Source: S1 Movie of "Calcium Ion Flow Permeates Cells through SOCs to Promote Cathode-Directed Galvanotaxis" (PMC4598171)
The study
The authors build a small silicone (PDMS) chamber in which cultured cells can be filmed while a direct current passes through the medium. They use it to ask how cells sense an electric field (EF), testing mouse fibroblasts and human prostate cancer PC3 cells.

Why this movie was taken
It is the basic long recording of untreated mouse fibroblasts in a constant 5 V/cm field, and also a test of the chamber over more than 20 h. The cells come from the dorsal skin of 1-day-old mice (passages 3 to 10) and were attached the day before. Transmitted-light time-lapse, single panel, 37°C, 5% CO2. No fluorescent marker is described; the green appears to be only the tint of the image. The chamber is 20 mm long and 0.8 mm wide. The arrow labelled EF marks the field direction (by convention, anode to cathode). Stated rate for migration recordings: one frame per 6 min; the last frame is printed 21h. Scale bar 100 µm.

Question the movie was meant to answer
How do the position, shape and orientation of the fibroblasts behave over a long time in a constant electric field?

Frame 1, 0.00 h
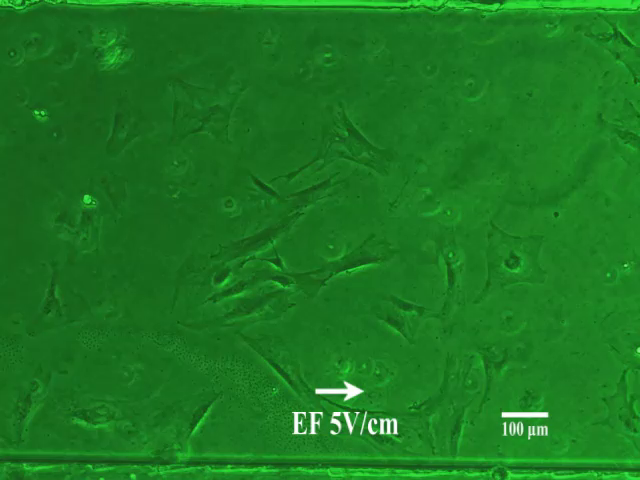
These are primary mouse skin fibroblasts, crawling cells that hold the substrate through integrin adhesions, push out actin-rich lamellipodia and pull up their rear by actomyosin contraction. Without a guiding cue, each cell chooses its own front and changes it from time to time. Here a direct current runs along the channel, parallel to its walls, with the cathode presumably in the arrow's direction. At 5 V/cm, a cell stretched 100 µm along the field spans about 50 mV, while one lying across it spans far less. Because the membrane insulates the interior, the field probably acts at the surface, by shifting membrane potential at the two ends or by dragging charged membrane proteins to one side. In other work, such fields have both steered cells and turned their long axes across the field; the movie tests whether, and how fast, either happens here.

At the start, the fibroblasts are well attached and sparse, flattened into spindles and polygons with tapered processes. They share no common axis: a central group in contact lies obliquely, closer to the field line, while others already stand across it. No common front is evident, and one still image cannot reveal migration direction. A few rounded, refractile bodies are probably poorly attached or dying cells, or debris.

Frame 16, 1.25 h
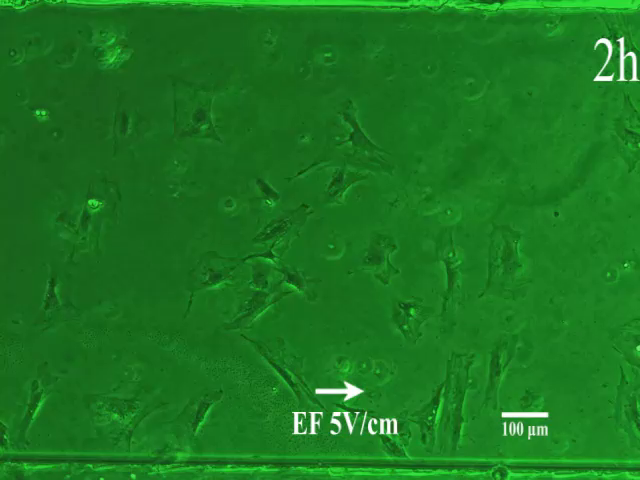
The fibroblasts are reshaping before they travel: within about 1.25 h, several have withdrawn the parts that reach along the field, while their bodies have moved little. The long cells of the central group shorten and partly lose contact. The one stretched toward the cathode pulls in its trailing process and becomes a compact polygon. The broad polygonal cell beyond it, and another near the opposite wall, draw in their presumed cathode-facing edges while the other edge holds, leaving both narrower along the field.

Cells already standing across the field largely keep their length, which argues against a general contraction caused by stress, although one oblique spindle has also barely changed. Probably adhesions at the field-facing ends are released and actomyosin, perhaps driven by local Rho activity or calcium, pulls them in. Narrowing would reduce the voltage across each cell. These are the first steps toward perpendicular alignment, but a common migration direction is not yet established.

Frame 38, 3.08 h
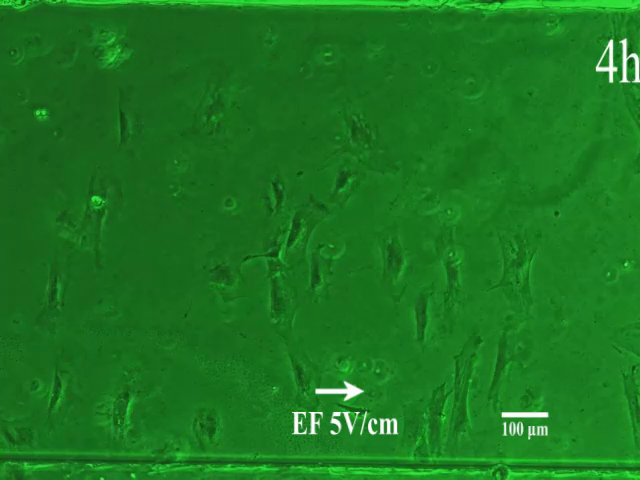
The fibroblasts have moved from contraction to re-extension, and by about 3 h most stand across the field. Many first became compact, then lengthened at the two flanks where the voltage difference is smallest: the pair cathodal to the central group rounded up before stretching into spindles. The oblique spindle that seemed unresponsive now releases its anode-side tip quickly, shortens and steepens, so its response was delayed rather than absent. A thin, branched process in the central cluster still runs along the field, perhaps held by neighbours.

The broad cell near the far wall collapses from its anode side, so retraction is not restricted to cathode-facing edges. Probably contraction at both poles favours Rac- and actin-driven protrusion along the flanks.

Several cell bodies have also shifted about 25–50 µm toward the presumed cathode while attached debris stayed put. Slow cathodal migration may be starting, although uneven retraction could explain part of the shift, and some already perpendicular cells barely moved.

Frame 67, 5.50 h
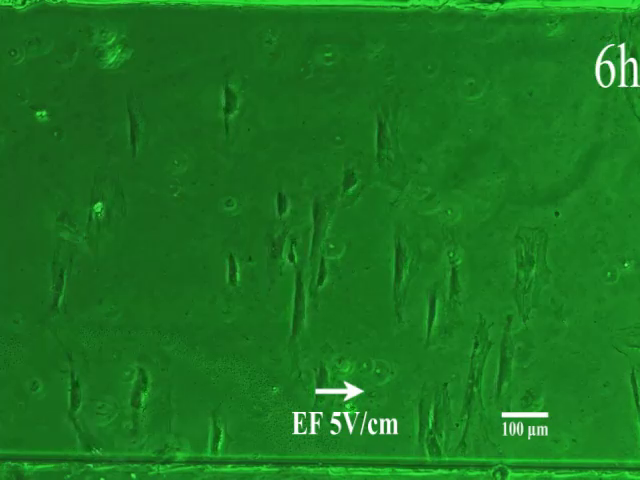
The fibroblasts are now both aligned across the field and migrating along it: between about 3 and 5.5 h most move toward the presumed cathode by about 10–45 µm, a few hardly at all, while attached debris stays put. Cells that were already narrow spindles shift too, so uneven retraction alone no longer explains the displacement. They travel sideways, with their long axes perpendicular to their path, so the cathodal side must protrude as well as the tips; probably small actin-driven advances there outpace release on the anodal side.

The exception in speed is a broad, oblique cell that enters from the anodal end and runs along the lower wall, covering about 140 µm, close to 60 µm/h. Fast cathodal travel therefore does not require perpendicular alignment; contact with the wall, which runs along the field, may help it.

Remaining misaligned cells repeat the earlier sequence. The branched process in the central cluster retracts quickly, apparently leaving its tip stuck to the substrate, and its cell rounds up before spreading again as a small spindle. The broad cell anodal to it condenses more slowly, then narrows and lengthens across the field. This suggests contraction strong enough to break persistent adhesions, followed by rebuilding along the flanks.

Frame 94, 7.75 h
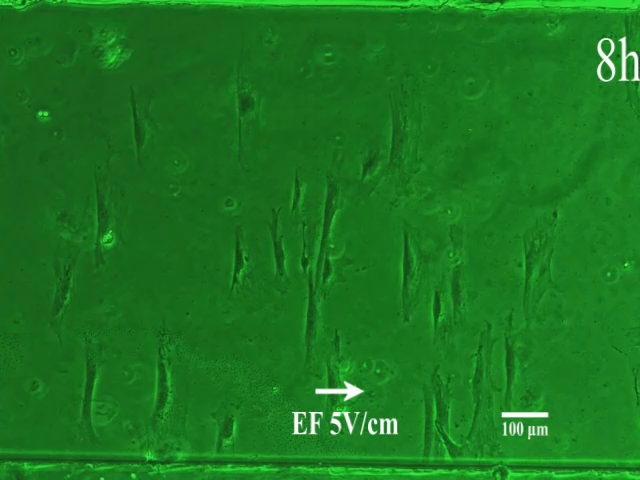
The fibroblasts now hold their alignment across the field while continuing sideways toward the presumed cathode, so orientation and migration coexist. Between about 5.5 and 7.75 h most advance about 10–45 µm, roughly 5–20 µm/h, while attached debris stays put. A few near either end of the view barely move. The cell running along the lower wall instead covers about 110 µm, passing the lower end of its neighbour and reaching the next spindle, so speed varies severalfold between cells.

Front and rear now run along the long sides of the aligned cells. Several have a smooth, taut anodal edge and a thin or ruffled sheet facing the cathode, including the broad cell at the cathodal end and the compact cell beside the central cluster. This supports asymmetric sideways migration: probably Rac- and actin-driven protrusion on the cathodal flank, with contractile actomyosin cables along the anodal one.

Some compact cells are still lengthening. The one near the lower wall stretches mainly in the first hour, then keeps its length, advancing about 45–55 µm overall. Extension at the tips and advance of the flank can therefore proceed together, so alignment does not require migration to stop.

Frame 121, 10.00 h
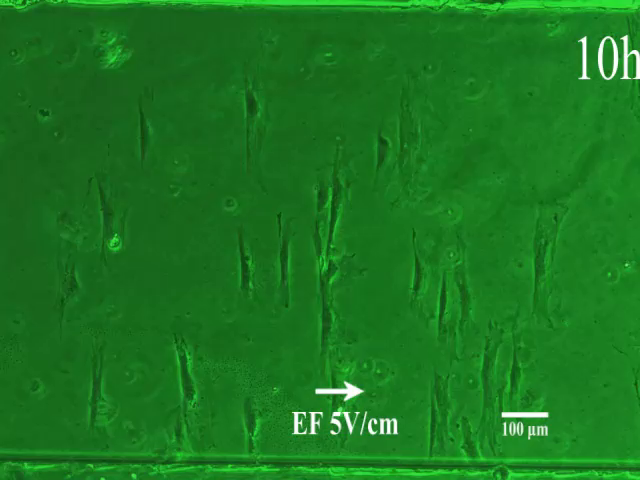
The fibroblasts keep both responses going: between about 7.75 and 10 h they stay perpendicular to the field and advance sideways toward the presumed cathode, most by only about 5–30 µm, with four cells covering 50–75 µm. Guidance is not lost, but the typical cell is moving more slowly than in the previous two hours.

The fast cells include the elongated one near the lower wall, which shifts about 50 µm with a smooth anodal edge and a granular, irregular cathodal edge, so being fully aligned does not slow a cell. Its compact cathodal neighbour covers a similar distance before and while stretching into a spindle. The cell running along the wall again moves farthest, about 70 µm, and passes beneath the elongated cell, turning upright as it does so. The small oblique cell near the upper group also becomes compact and upright first, then grows thin tips.

A compact cell anodal to the central pair catches up and settles against it without a visible reversal. Other fibroblasts often retract or turn away on contact; here the field cue probably outweighs that response, although adhesion between the cells could also hold them together.

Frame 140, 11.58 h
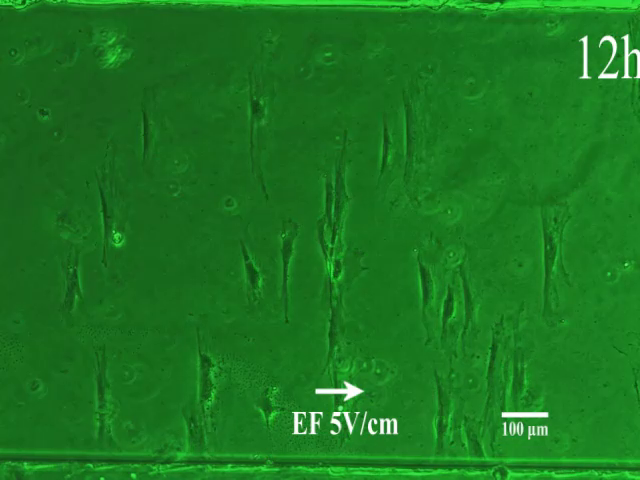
The fibroblasts keep their perpendicular alignment and advance toward the presumed cathode, but unevenly: between about 10 and 11.6 h many cover only about 5–20 µm, while the long cell near the lower wall advances about 45 µm. This looks like a slower spell, though with so few cells it may be ordinary variation.

Its compact neighbour shows what can hold a cell back. It stretches between the wall and its cathodal side, its tail thinning to a thread that can barely be traced to the wall, while its body gathers into a small star shape. Probably adhesion to the wall still resists contraction and the cell's cathodal pull. The compact cell in the central group also rounds up briefly while staying in contact, so contact does not force separation.

Alignment is actively maintained rather than fixed: the small upper cell lengthens into a spindle and its broad neighbour narrows, while one central cell tilts obliquely. At the cathodal end, the broad cell's leading side becomes concave between two extended corners, so tension as well as protrusion probably shapes that flank.

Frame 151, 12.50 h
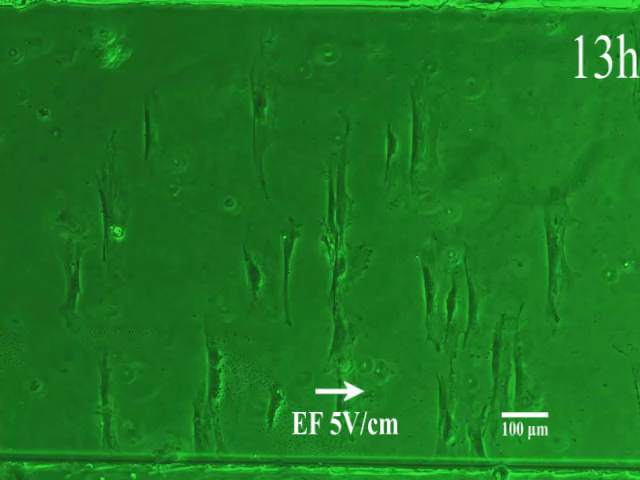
The fibroblasts keep both responses going: they hold their alignment across the field and, between about 11.6 and 12.5 h, most creep about 5–20 µm toward the presumed cathode. The star-shaped cell reorients fastest. Pieces of its tail stay visible at the wall until about 12 h and then disappear; at the same time it draws in its arms and becomes an upright spindle, all within about half an hour, then thickens with an irregular cathodal edge. A cell that loses its tether can therefore rebuild its axis and sideways polarity quickly, even after hours in the field.

In the central group, the compact cell pushes a ruffled sheet toward the cathode while still in contact, and the cell below it fans out and narrows again. This fits repeated local actin-driven protrusion, of which only some is kept.

One caution: the long cell near the lower wall advances about 20 µm into a dotted patch of substrate, leaving little stippling behind it. Its granular leading edge, which I counted as part of an active front, may partly be particles it sweeps up or engulfs.

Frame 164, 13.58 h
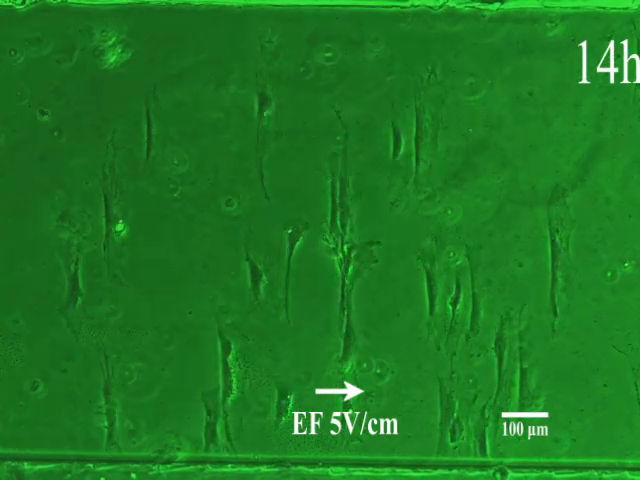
The fibroblasts are still guided by the field, staying across it and moving sideways toward the presumed cathode, but speed differs widely between cells. By the printed 14h mark, the long cell near the lower wall has moved about 30 µm, and its wall-side and freed neighbours roughly 20 µm. Many others advance only 0–10 µm, so differences in adhesion or contractility probably set the pace.

The long cell leaves the stippled substrate largely cleared behind it, and the freed cell, also on stippling, carries a similar granular cathodal edge. This strengthens the idea that these fronts gather particles, whether swept up or engulfed; the granules alone do not prove ruffling.

The spindle anodal to the central group pushes a fan toward the cathode from its upper end, while its thin lower tail hardly moves. Within one cell, protrusion can therefore become concentrated at one end of the cathodal flank, while adhesion probably holds the other. In the central group, the lower cell narrows and shifts about 15–20 µm as its neighbour's cathodal sheet draws into a narrower, branched process, with contact kept.

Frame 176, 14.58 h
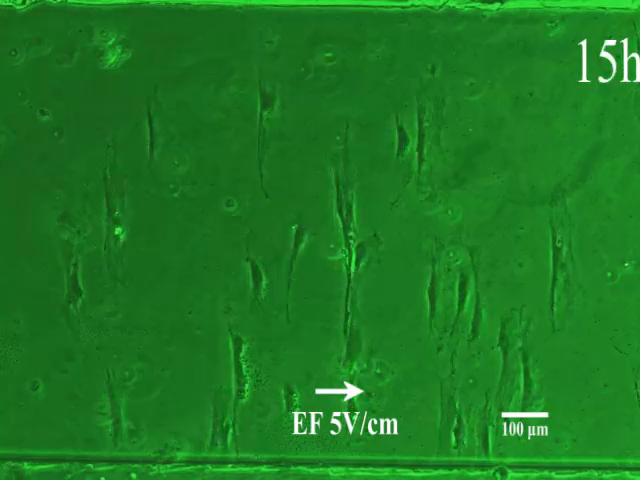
The fibroblasts continue to advance sideways toward the presumed cathode, and in the central group the main work now is pulling in the anodal side. The two parallel upper spindles draw together, closing most of the gap between them in the last half hour or so. Meanwhile the ruffled material on the group's anodal side shrinks and is drawn in against the group, uncovering a piece of debris that has lain on the substrate since the start. This looks like contraction detaching lingering rear adhesions, with contact between the cells kept. On the cathodal side, the branched process shortens into a compact body, so that extension is only partly kept.

The fan-bearing spindle supports the idea of a held tail: its upper end moves about 10–15 µm while the lower tip stays fixed, tilting the cell off the perpendicular. Uneven adhesion can therefore temporarily disturb alignment.

The long cell near the lower wall again moves about 20–25 µm, with granules still along its front. Cells near the cathodal end and the upper wall barely move, so the differences in pace persist.

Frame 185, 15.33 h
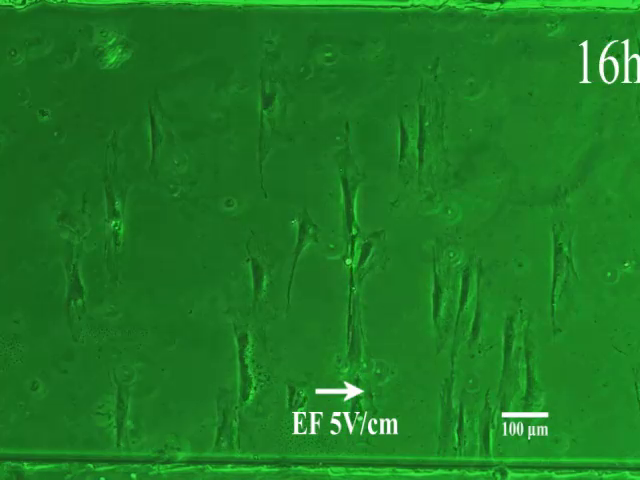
The fibroblasts stay across the field and keep advancing sideways toward the presumed cathode, and the fan-bearing spindle shows how far a front can lead while the rear stays anchored. By about 15.3 h its upper end has spread into a broad, cornered sheet toward the cathode. The lower tail stays pinned: it thins and bends, but its faint tip draws in by no more than about 10–15 µm. The old adhesion is therefore still holding, and the cell lengthens and tilts between it and the new front. Probably traction from the sheet adds to the tension in the tail.

In the central group, the compact cell renews its cathodal sheet and the lower cell moves roughly 15 µm while contact persists. Protrusion there appears to come in repeated bouts, followed by partial withdrawal.

The long cell near the lower wall advances another 15–20 µm with granules along its front, and its freed neighbour spreads wider. The upper pair hardly advances, but its compact member narrows into a spindle, again showing that reshaping and travel can be separate.

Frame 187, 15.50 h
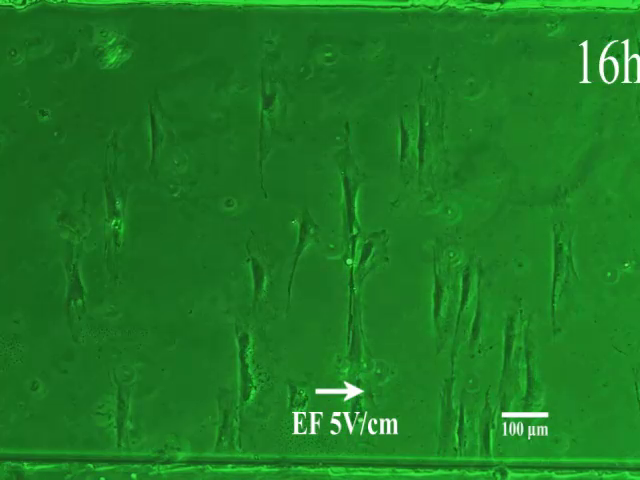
The fibroblasts hold their perpendicular alignment and do not measurably travel, because only one recording step, about six minutes, separates this image from the last new one. At 5–20 µm/h most would move only about 0.5–2 µm, so a pause cannot be told from steady creeping.

In the central group, the compact cell's branched upper corner gains about 3 µm toward the cathode and becomes denser at its end. The rim of the sheet beneath it gathers into a dense spot without measurable spread, while the body stays in contact with its neighbours. This could be another small step of protrusion, probably driven by actin polymerisation, but it is near the limit of what can be resolved; whether the gain is kept depends on new adhesions forming before the sheet withdraws.

The fan-bearing spindle keeps its lower tip essentially in place. The thin end grows fainter but does not draw in, so the tail is still anchored.

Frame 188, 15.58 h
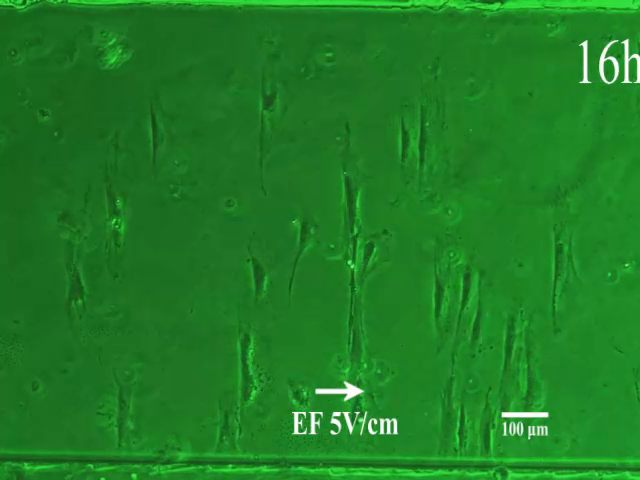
The fibroblasts show no measurable travel or turning over this one recording step of about six minutes, which is expected for cells that move only micrometres per hour, and alignment across the field holds.

The fan-bearing spindle's body, fan and upper tail stay where they were. The last 20 µm or so of its tail has become too thin and faint to place its tip. A small retraction is possible, but thinning of a stretched process would look the same, so release of the anchor cannot be claimed. The cathodal fan does not widen.

In the central group, the compact cell keeps its branched upper corner extended toward the cathode, now as a dense tip joined by a thinner arm, with a shift of no more than about 2 µm. The recent bout's reach is thus still held, though too briefly to call it kept.

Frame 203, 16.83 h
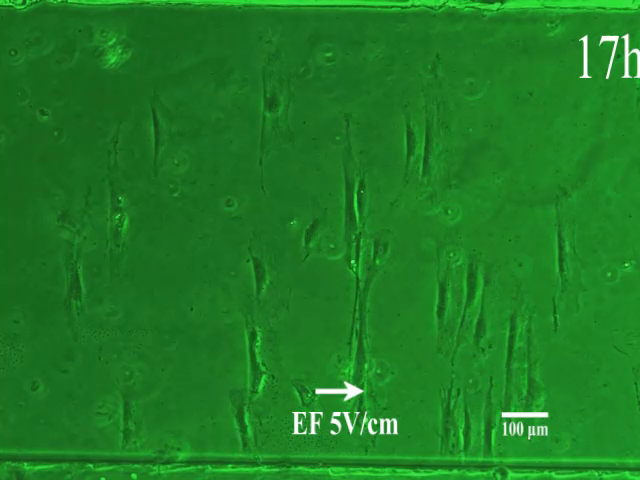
The fan-bearing spindle finally loses its rear tether, in one abrupt step. Its thin tail stays pinned at nearly the same spot for over an hour while the body creeps toward the presumed cathode. Then, between two successive recordings about six minutes apart, the stretched tail gives way: roughly 60 µm of its length next to the body disappears, leaving a short stub on a compact oblique cell. A faint piece some 50 µm long still lies at the old anchor, though image compression could be holding an old view of it. The tail therefore probably tore rather than peeling off cleanly. This looks like stored tension overcoming a stretched process whose adhesion was stronger, followed by elastic and actomyosin recoil; a calcium- or protease-triggered release is possible. Breaking of retraction fibres behind moving cells is known from other cell types (PMC5674152).

In the central group, the compact cell's body follows its cathodal sheet by about 20 µm while the branched corner smooths out, so this bout's gain is at least partly kept. Its upper neighbour becomes narrow and refractile, probably contracting and thickening.

The long cell near the lower wall narrows while advancing about 15–20 µm, and its wall-side neighbour moves roughly 30 µm. Perpendicular alignment otherwise persists.

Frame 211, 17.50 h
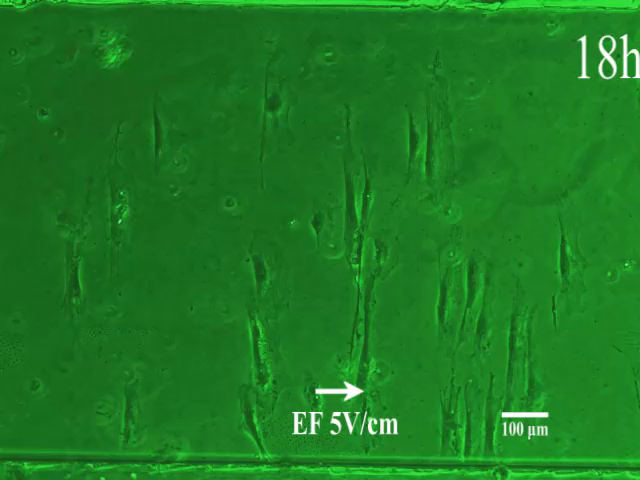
The fan-bearing spindle, now free of its tail, keeps its guidance without quickly regaining its long shape. Within about 15 minutes it draws in most of its remaining tail and swings from oblique to nearly upright. By the printed 18h mark it has shifted roughly 10–15 µm toward the presumed cathode, still a small teardrop with a short lower process. The star-shaped cell rebuilt a spindle in about half an hour, so recovery after release varies, probably with how fast new adhesions form at the flanks.

Near the lower wall, the wall-side cell advances about 20–30 µm while stretching a thin end to the wall, which tilts it. The long cell straightens as its hooked cathodal corner merges into a broader granular front, a net gain of about 10–15 µm.

In the central group, the two long lower processes separate along part of their length, opening a narrow gap while still touching above. The compact cell's cathodal sheet spreads, then becomes ragged with little body advance, another bout only partly kept. Alignment across the field otherwise persists.

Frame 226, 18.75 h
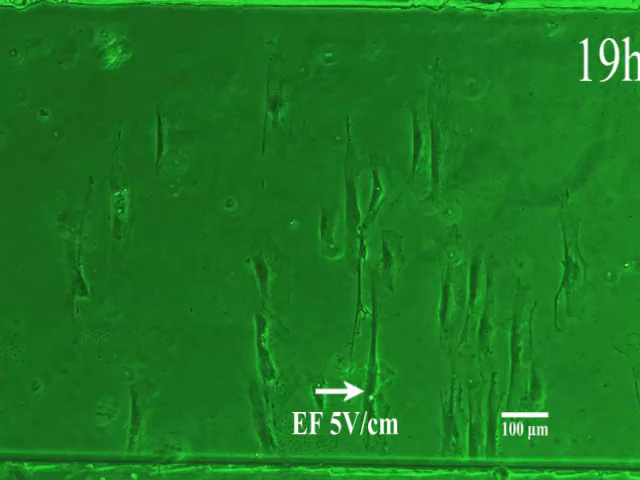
The fibroblasts in the central group are now coming apart as the cells move toward the presumed cathode, so the contacts kept for hours were not permanent. The compact cell narrows and pulls clear within about 40 minutes, then re-spreads as a small angular cell some 15 µm farther on. The long lower cell separates from its anodal partner and its upper end withdraws late, while that partner's process thins to a beaded thread, apparently stretched between lingering attachments. Above, the two spindles splay into a Y, still joined at the base. Probably unequal traction and contraction, rather than a lost field response, overcome cell–cell and substrate adhesion.

The formerly fan-bearing cell has lengthened from a teardrop into a short upright spindle and shifted about 20 µm, so its alignment recovered over roughly two hours after tail release. Near the lower wall, the wall-side cell advances about 20 µm and meets the long cell's lower end without an evident reversal. Elsewhere, perpendicular alignment and slow cathodal travel persist.

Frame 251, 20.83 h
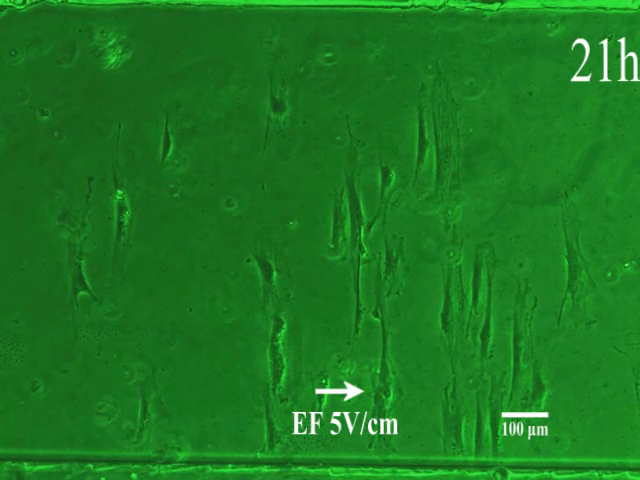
The fibroblasts are still responding to the field near the end of the recording: most stand across it and have moved sideways toward the presumed cathode, by up to about 30 µm in two hours. Reshaping and release therefore still work at about 21 h, but travel has slowed: nine cells followed from about 3 h moved at a median of about 10 µm/h until 8 h and about 5 µm/h after 14 h. Weaker guidance, stronger adhesion, crowding or declining cell health could each explain this, and this movie alone has no field-free control.

In the central group, the Y opens as its cathodal arm gathers into a compact body trailing a thin process. A swelling on the stretched beaded thread first bulges toward the cathode, then bridges to the long lower cell, and finally sits against that cell as a small dark body. The thread remains behind, shorter. Probably traction from the advancing cell pulls over a shared contact or a cell fragment; which one is unclear.

The formerly fan-bearing cell lengthens and draws alongside the central spindle. The long cell near the lower wall advances about 25–30 µm with its granular front intact. At the anodal end, a cell sends out a cathodal point while its body hardly moves, so pace still differs between cells.

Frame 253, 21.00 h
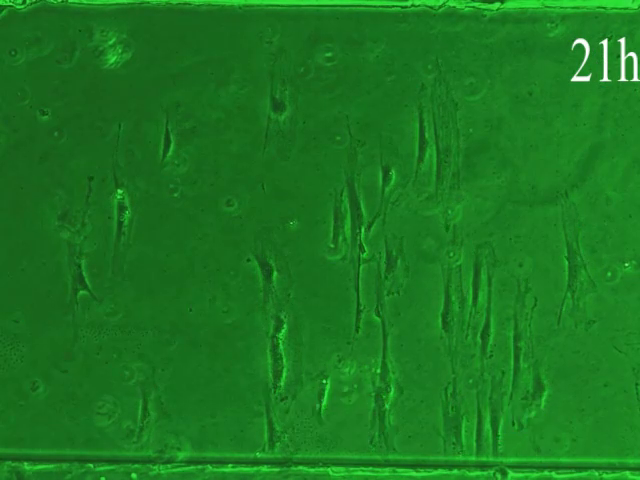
The fibroblasts end the recording as they were one recording step, about six minutes, earlier: aligned across the field, with no measurable travel. At their recent pace of about 5 µm/h, most would move less than 1 µm in this time, so the stillness does not mean the response has stopped. In the central group, the small dark body stays against the long lower cell and the shortened thread stays in place. The recent transfer has therefore held so far, but whether the body is a contact or a cell fragment is still unresolved.

The cells that seem to appear near the lower wall are not new arrivals; the removed labels had partly covered them. The short upright spindle is the cell freed from the wall at about 12 h, which has kept moving toward the cathode and has kept or regained its axis. The broader cell beyond it has a ragged lower end and a curved cathodal edge. Both lie mainly across the field, so they fit the alignment seen elsewhere.

